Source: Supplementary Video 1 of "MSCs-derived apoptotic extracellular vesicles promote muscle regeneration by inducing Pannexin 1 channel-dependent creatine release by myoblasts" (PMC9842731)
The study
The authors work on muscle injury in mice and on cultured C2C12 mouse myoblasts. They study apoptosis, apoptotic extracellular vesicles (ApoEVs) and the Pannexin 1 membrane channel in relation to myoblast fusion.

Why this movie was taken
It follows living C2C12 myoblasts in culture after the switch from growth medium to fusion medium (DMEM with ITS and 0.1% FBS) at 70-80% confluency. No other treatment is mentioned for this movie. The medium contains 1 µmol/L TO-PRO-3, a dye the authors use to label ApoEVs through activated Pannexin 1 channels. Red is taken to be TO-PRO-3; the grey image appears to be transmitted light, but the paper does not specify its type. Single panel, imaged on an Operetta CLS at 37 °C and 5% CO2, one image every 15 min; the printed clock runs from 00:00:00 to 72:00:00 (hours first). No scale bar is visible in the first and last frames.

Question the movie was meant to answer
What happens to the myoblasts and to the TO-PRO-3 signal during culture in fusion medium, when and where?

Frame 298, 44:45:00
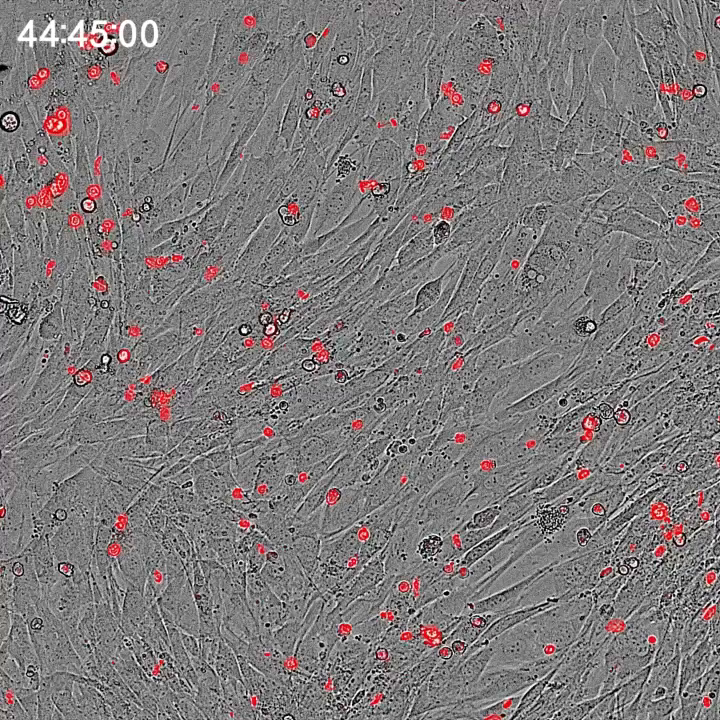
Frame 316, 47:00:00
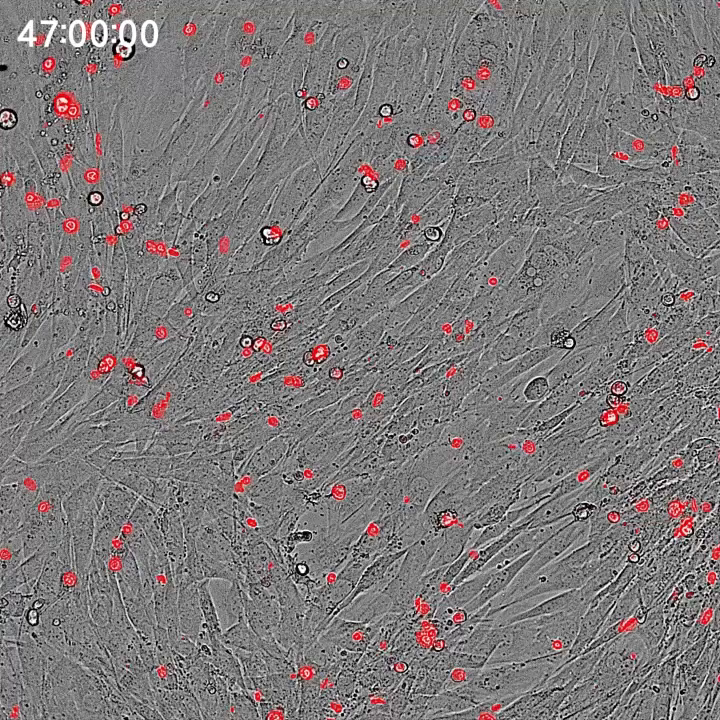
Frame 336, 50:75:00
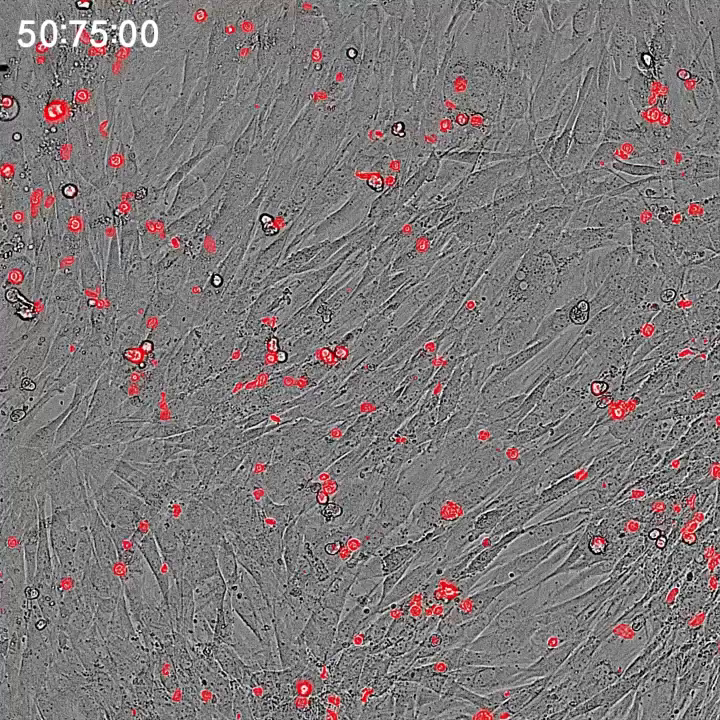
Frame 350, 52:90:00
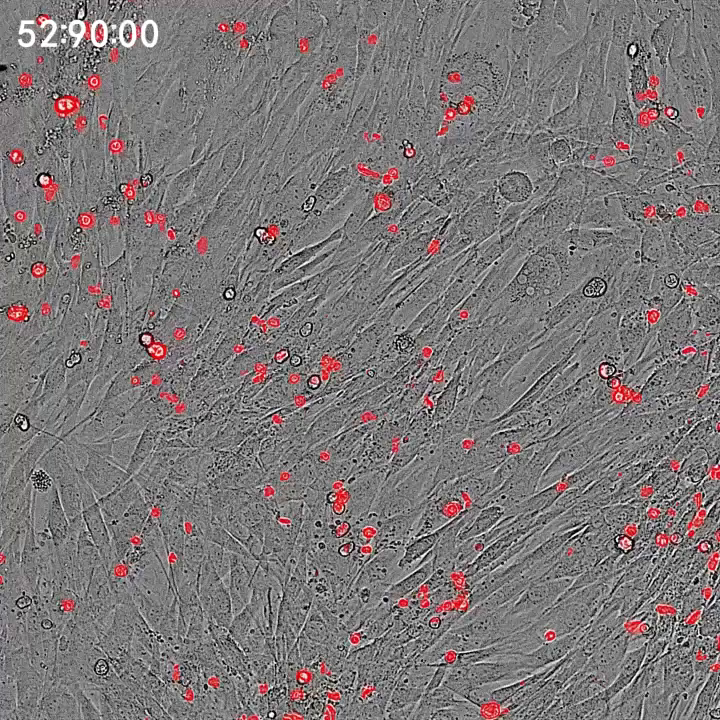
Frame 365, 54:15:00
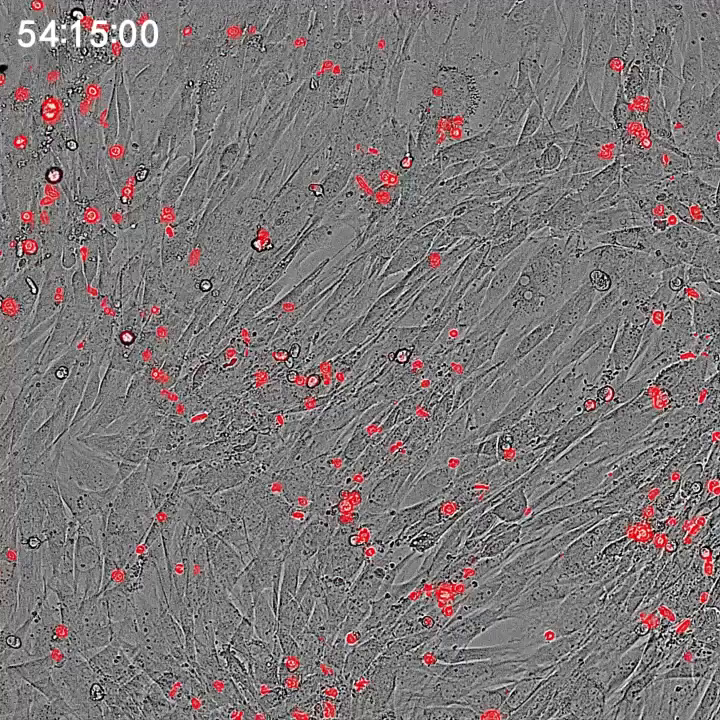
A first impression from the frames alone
One dying cell holds a labelled lobe beside a refractile, dye-poor lobe for most of a day. Seen: a rosette-like dying cell gains TO-PRO-3 on one side by about frames 289-298. It then persists as a compact body with a labelled lobe against a crisp, bright-centred lobe through about frame 427, and becomes mostly labelled pieces by about 440. Inference: parts of one dying cell may be sealed off from each other, with separate permeability or nucleic acid content, so dye entry may be set per fragment rather than per cell. A second, attached labelled fragment is the main alternative.

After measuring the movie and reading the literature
Two dead cells stuck together, not one
In this one example, what looked like a dying muscle precursor cell with a dyed half and a dye-free half is an older, already dyed dead cell touching a neighbour that died about half a day later and filled with dye only many hours after that.

What cannot be tested comes first: this movie has no z-stack, membrane or nuclear marker and no companion movie, so contact, engulfment and route of dye entry stay open. The case is one pair of bodies (1 of 1 tracked).

The first reader saw a dying C2C12 cell that took up TO-PRO-3 in one lobe and kept a refractile, dye-poor lobe for most of a day, and suggested separately sealed parts of one cell. The paired body is real, but it is two cells.

The red lobe is the older one. From frame 284 it links backward through 36 consecutive distinct images to 208, with no step over 8.8 px and no other red body within 53 px. The next link fails the 20 px limit; by eye it continues to a round refractile cell that reddens at about 186-198 and flattens at 204-207. The rosette appears at 285, about 43 h, around this existing body. The red body moves 13.8 px in that interval, more than in any other accepted link, but the next candidate is 60 px away and its dye shows no step. So the rosette cell did not gain dye on one side. The mask separates two red bodies at 411-425 and, after merging in several images of 428-436, from 438 on; they end about 38 px apart. This meets the first reader's own refuting condition.

The refractile lobe is the later cell. Its rim is at background in the frames sampled from 298 to 336 (0.6-3.2), faint at 350-399 (6-15), clear at 405-427 (28-42) and flooded at 433 (130), without clipping. Part of the faint middle signal may be spill from its neighbour. Rosette to full label took roughly 22 h on a clock that prints impossible minutes, with many repeated frames. I infer late membrane failure of an uncleared apoptotic cell. The nearest paper opened describes low early entry through PANX1 and high entry after permeabilisation; nothing new is left beyond one C2C12 example.

A small remainder survives: at 421-432 the later body has one red and one poorly labelled part. Fragments with and without DNA are documented, so separate permeability is not needed.

I asked whether cells die preferentially beside labelled remnants: 15 of 102 onsets within 12 px, 20.4 expected. One strict setting gave 4 of 7 against 1.3. The detector missed two of four known rosettes, so this is a weak null.

The source paper shows this experiment only as whole-field images and summed dye. The juxtaposition stands; the proposed compartment biology does not.

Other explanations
1) One cell with sealed lobes of different permeability (first reader). Test: was the lobe present before the cell died? It was, and was tracked for about 77 frames as a lone body. <3% for the main lobes.
2) Equal dye hidden by white saturation or focus. Test: clipping and rim redness. Grey not clipped, rim at background beside a bright lobe. <3%; focus may still contribute to the weak 350-399 signal, no z-stack.
3) Spill-over of red from the older body: plausible for part of the weak 350-399 rise; does not explain 411-425, when the second body has its own separate red region.
4) The later cell had engulfed the remnant and died because of it: engulfment is untestable in 2D. The general form came out against: 15 death onsets within 12 px of a labelled body against 20.4 expected, of 102 detected. That detector found 2 of 4 known rosettes, masks red areas and was not checked for false calls, so the null is weak; one stricter setting pointed the other way (4 of 7 against 1.3 expected, p=0.02).
5) Within the later body at 421-432, one part red and one not: nuclear against nucleus-free fragment, or fragments leaking at different times. Undecided, n=1.

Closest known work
Nearest, PMC6288192 (opened in passages): TO-PRO-3 enters apoptotic cells through caspase-activated PANX1 early, or on membrane permeabilisation. Same: low, then high dye entry. Differs: Jurkat/THP-1 cells, flow cytometry. Left as new: nothing beyond a single C2C12 example.
PMC5663759 (opened in passages): DNA is present in some apoptotic bodies and not others; covers the part-labelled body at 421-432. Differs: flow cytometry and confocal images, not a tracked myoblast.
PMC8720079 and PMC5216131 (abstracts only): apoptosis progressing to secondary necrosis.
PMC10684882 (opened in passages): C2C12 cells engulf dead thymocytes. PMC12897927 (opened in passages): long exposure to apoptotic cells disrupts myotube formation. Relevant only if the remnant was engulfed.
PMC11524473 (opened in passages): microglia die after engulfing debris; parallel for rival 4 in another cell type.

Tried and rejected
Whether deaths begin preferentially on or next to labelled remnants: first script gave no events and crashed. Strict thresholds: 2 of 11 (1.9 expected), 7 of 29 (5.3), 0 of 6 (0.7), 4 of 23 (3.8), and 4 of 7 (1.3, p=0.02), the last not kept because of several settings and tiny n. Sensitive thresholds, within 12 px: 15 of 102 (20.4), 14 of 86 (17.1), 12 of 76 (15.3); no excess, but only 2 of 4 known rosettes recovered each time. Saturation as cause of the dark lobe: rejected. Forward auto-track merges the bodies from about 350 to 408 and was replaced by hand-marked positions. Checks failed.

